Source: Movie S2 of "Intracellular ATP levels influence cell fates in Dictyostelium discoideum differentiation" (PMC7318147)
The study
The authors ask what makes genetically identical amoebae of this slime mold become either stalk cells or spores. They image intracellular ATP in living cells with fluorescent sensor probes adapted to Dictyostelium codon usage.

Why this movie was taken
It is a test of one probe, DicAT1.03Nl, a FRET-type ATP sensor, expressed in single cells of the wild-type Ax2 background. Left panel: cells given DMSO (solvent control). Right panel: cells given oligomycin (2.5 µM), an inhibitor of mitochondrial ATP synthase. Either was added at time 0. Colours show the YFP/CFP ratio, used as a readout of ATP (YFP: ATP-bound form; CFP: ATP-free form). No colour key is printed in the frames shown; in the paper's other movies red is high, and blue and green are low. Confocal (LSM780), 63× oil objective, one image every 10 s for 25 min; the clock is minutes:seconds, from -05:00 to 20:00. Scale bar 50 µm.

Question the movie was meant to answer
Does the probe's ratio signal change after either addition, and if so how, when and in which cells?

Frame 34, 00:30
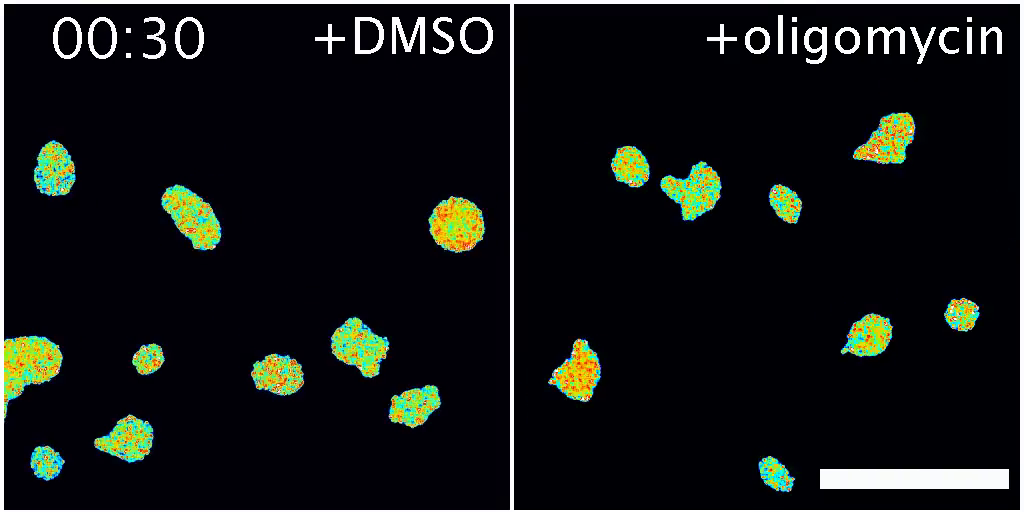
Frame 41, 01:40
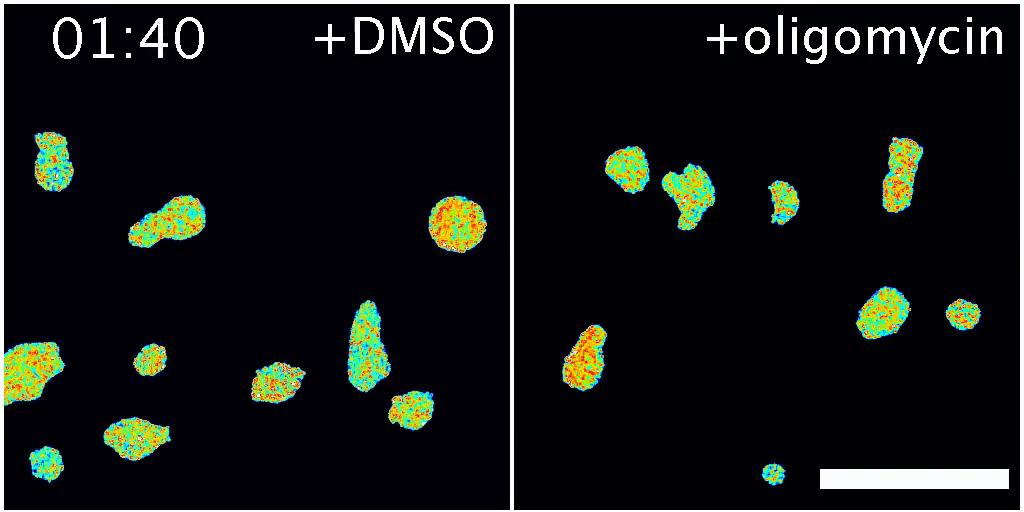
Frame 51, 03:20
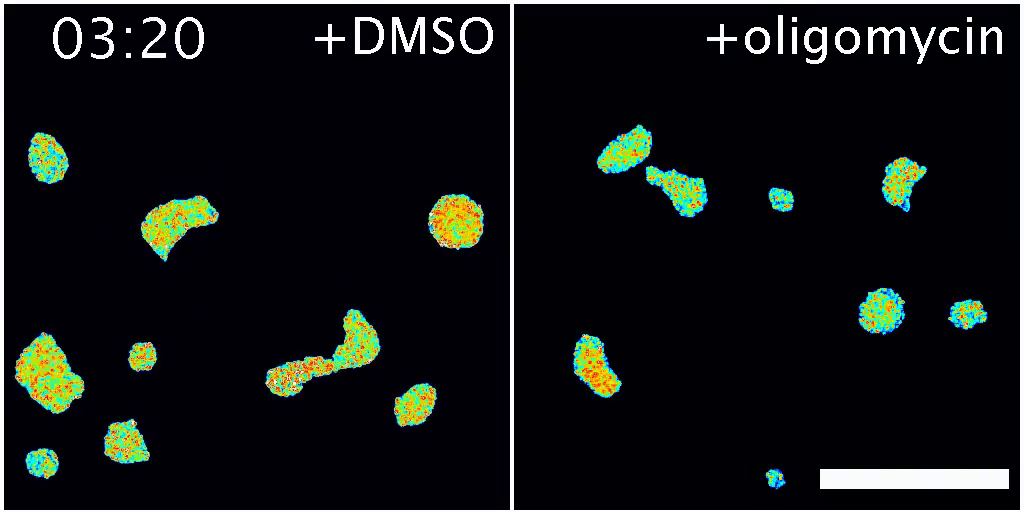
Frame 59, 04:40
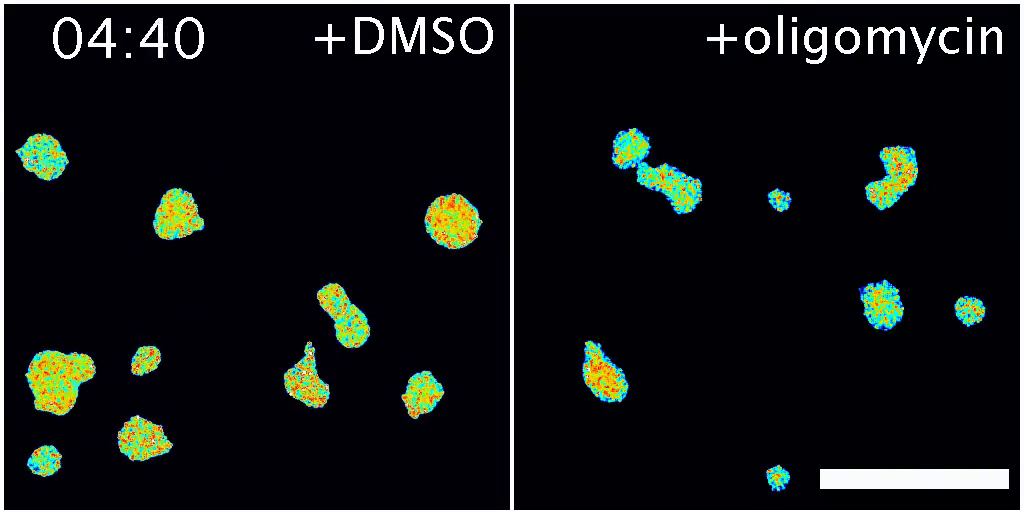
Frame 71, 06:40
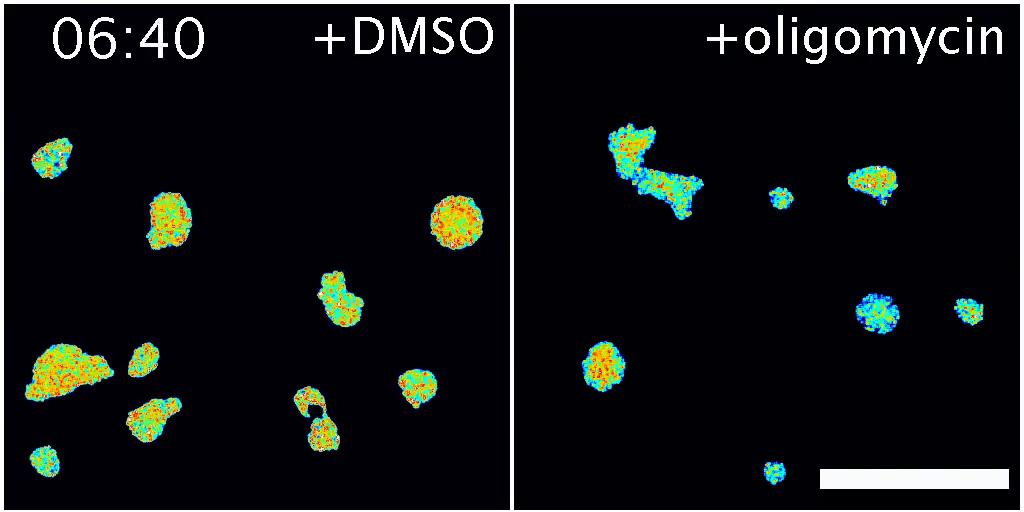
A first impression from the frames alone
Slowing and loss of spread area precede the clear fall in ATP readout. Seen: the large cell's profile shrinks sharply within about 40 s of addition and it hardly travels after about 01:30. The lower-left cell slows from about 6 to about 1 µm/min while its ratio is still high. Their clear ratio falls come later. Inference: something upstream of bulk ATP loss may stop these cells first, such as a mitochondrial stress signal, a calcium or pH change, lost adhesion, or an off-target drug effect. A probe near saturation could also hide the first part of the ATP fall. Mechanical disturbance is possible, though DMSO cells show no comparable lasting arrest.

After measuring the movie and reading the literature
Cells not clearly stopping before ATP falls
Of the two amoebae said to stop moving before their ATP signal fell after oligomycin, one stopped at about the time its signal began to fall and the other was still crawling as it fell; a second movie leaves a weaker hint that drug-treated cells are already still about a minute before their signal drops.

Tests that could decide the cause (raw channels, adhesion, pH, calcium, replicate fields) cannot be run here. The test that can be run, timing, came out against the claim in the named cells: 0 of 2 clearly stop before their ATP readout starts to fall.

The large cell does contract after oligomycin, from 173 to 100 µm² in 40 s, then regains about 135 µm². It had lost more before the drug, although no DMSO cell lost as much in the first two minutes. It stops for good at 1.3-1.5 min. Its ratio starts down at 1.3 min (0.5-2.1) by line fit, or crosses 95% at 1.7 min. The order depends on the threshold.

The lower-left cell slowed a minute before the drug, crawled again at up to 5.7 µm/min while its ratio fell, and slowed durably only at about 4 min.

Across 8 tracked drug cells, speed falls first in 3, ratio first in 2, and no lasting slowing is found in 3 at these thresholds. The same slowing test fires in 6 of 8 DMSO cells. Displacement does not differ from DMSO in 0-4 min. In addition, all 8 drug cells step up in ratio at frame 31, as the paper's Figure S2D also shows. A refocus is my inference. It makes early onsets in this movie unsafe.

Movie S1 speaks partly for the first reader. Both arms move equally little in 0-2 min. DMSO cells then resume; drug cells do not. Before a 3% probe fall, 21 of 21 drug cells show less outline change than the DMSO median (p=0.0005), and image decorrelation agrees in 20 of 20 (p=0.037). Yet 4 of 10 DMSO cells are as still by outline, the decorrelation measure finds no difference before 3 min nor from the fluorescence peak (p=0.15), and 18 of 21 drug cells were already declining before addition. There is one field per arm. Footprints do not generally shrink: 12 of 21 are larger.

The paper reports the probe response only. The nearest later paper, PMC9623536, uses the same drug dose but I found no timing of arrest there. Other respiratory poisons change shape and actin within minutes in this species.

Conclusion: eventual quieting with oligomycin is seen. Its precedence over ATP loss is not shown in the named cells; S1 leaves an unreplicated lead. Upstream signalling remains untested.

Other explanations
1. A signal upstream of bulk ATP loss stops cells. About 15%. For, all from S1: 21 of 21 drug cells below the DMSO median in outline change 1.5-0.5 min before a 3% fall (p=0.0005); mask-free decorrelation 20 of 20 (p=0.037). Change relative to own baseline at 2-3 min 0.47 vs 1.00 (p=0.003) and at 2.5-3.5 min 0.42 vs 0.93 (p<0.001). Mask-free difference at 3-4 min p=0.023, and net displacement at 2-4 min p=0.019. Against: mask-free measures show no significant difference at 0-3 min (p=0.21-0.37) or relative to own baseline at 2-3 min (p=0.88) and 2.5-3.5 min (p=0.068); counted from the fluorescence peak, the mask-free test is p=0.15 (outline test p=0.037); 18 of 21 drug cells but 5 of 10 DMSO cells were already declining before addition. One field per arm: cells are not independent replicates.

2. ATP falls first but the probe shows it late. About 10%. Kd near 1.1-1.4 mM against about 1 mM ATP argues against full saturation, yet the two probes disagree on onset (S2 about 1-2.5 min at 95%; S1 3.5-5.7 min at 95%).

3. Mechanical disturbance alone. About 5%; cannot explain lasting arrest in the drug arm, as S1 DMSO cells resume by 3-4 min.

Not testable here: adhesion, calcium, pH, off-target drug action.

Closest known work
PMC9623536 (opened at passages), nearest: same group, oligomycin 2.5 µM on vegetative cells at 10-s intervals with a related probe. Same assay; separately, in the paper's undrugged cells, ATP level and speed do not correlate in the vegetative phase. I found no passage on order of arrest and ATP fall. Its supplement was not available to me.
PMC8635511 (opened at passages): azide and dinitrophenol quickly change shape and actin in Dictyostelium, with rounding of all cells by 1 h in azide; no oligomycin and no ATP probe in the passages read.
PMC4030964 (opened at passages): review on mitochondria and movement; nothing on this timing.
PMC12857616 (abstract only): AMPK arrests mitochondria, not cells, under energy stress.
Left as new: nothing in S2; in S1 an unreplicated lead on timing.

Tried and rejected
Hinge fits of ratio onset: intervals often minutes wide, several at the fit boundary, so supplemented by thresholds.
General loss of spread area: at 1-2 min only 2 of 8 S2 drug cells (7 and 16) are well below their area just before addition; five are larger or equal and one is at 0.98. S1 drug cells split 12 of 21 larger. My earlier figure of +19% used the whole pre-drug mean as baseline and overstated this.
Refocus as the cause of the frame-31 step: inferred only. S1 shows no such step (area 1.01 and 1.00, intensity 1.02 in both arms), and within-cell texture is flat, so a focus shift is not a supported objection to S1.
Brightness matching in S1: 11 drug vs 5 DMSO cells, similar at 1-3 min, 0.030 vs 0.049 at 3-4 min, not tested for significance.
First pixel scale was wrong, corrected; speeds in checks differ by about 6%. S1 masks are unreliable after about 5 min. Tracks 2 and 5 merge at about 3.3 min.
Not possible: raw channels, adhesion, calcium, pH, resistant strain, replicate fields.

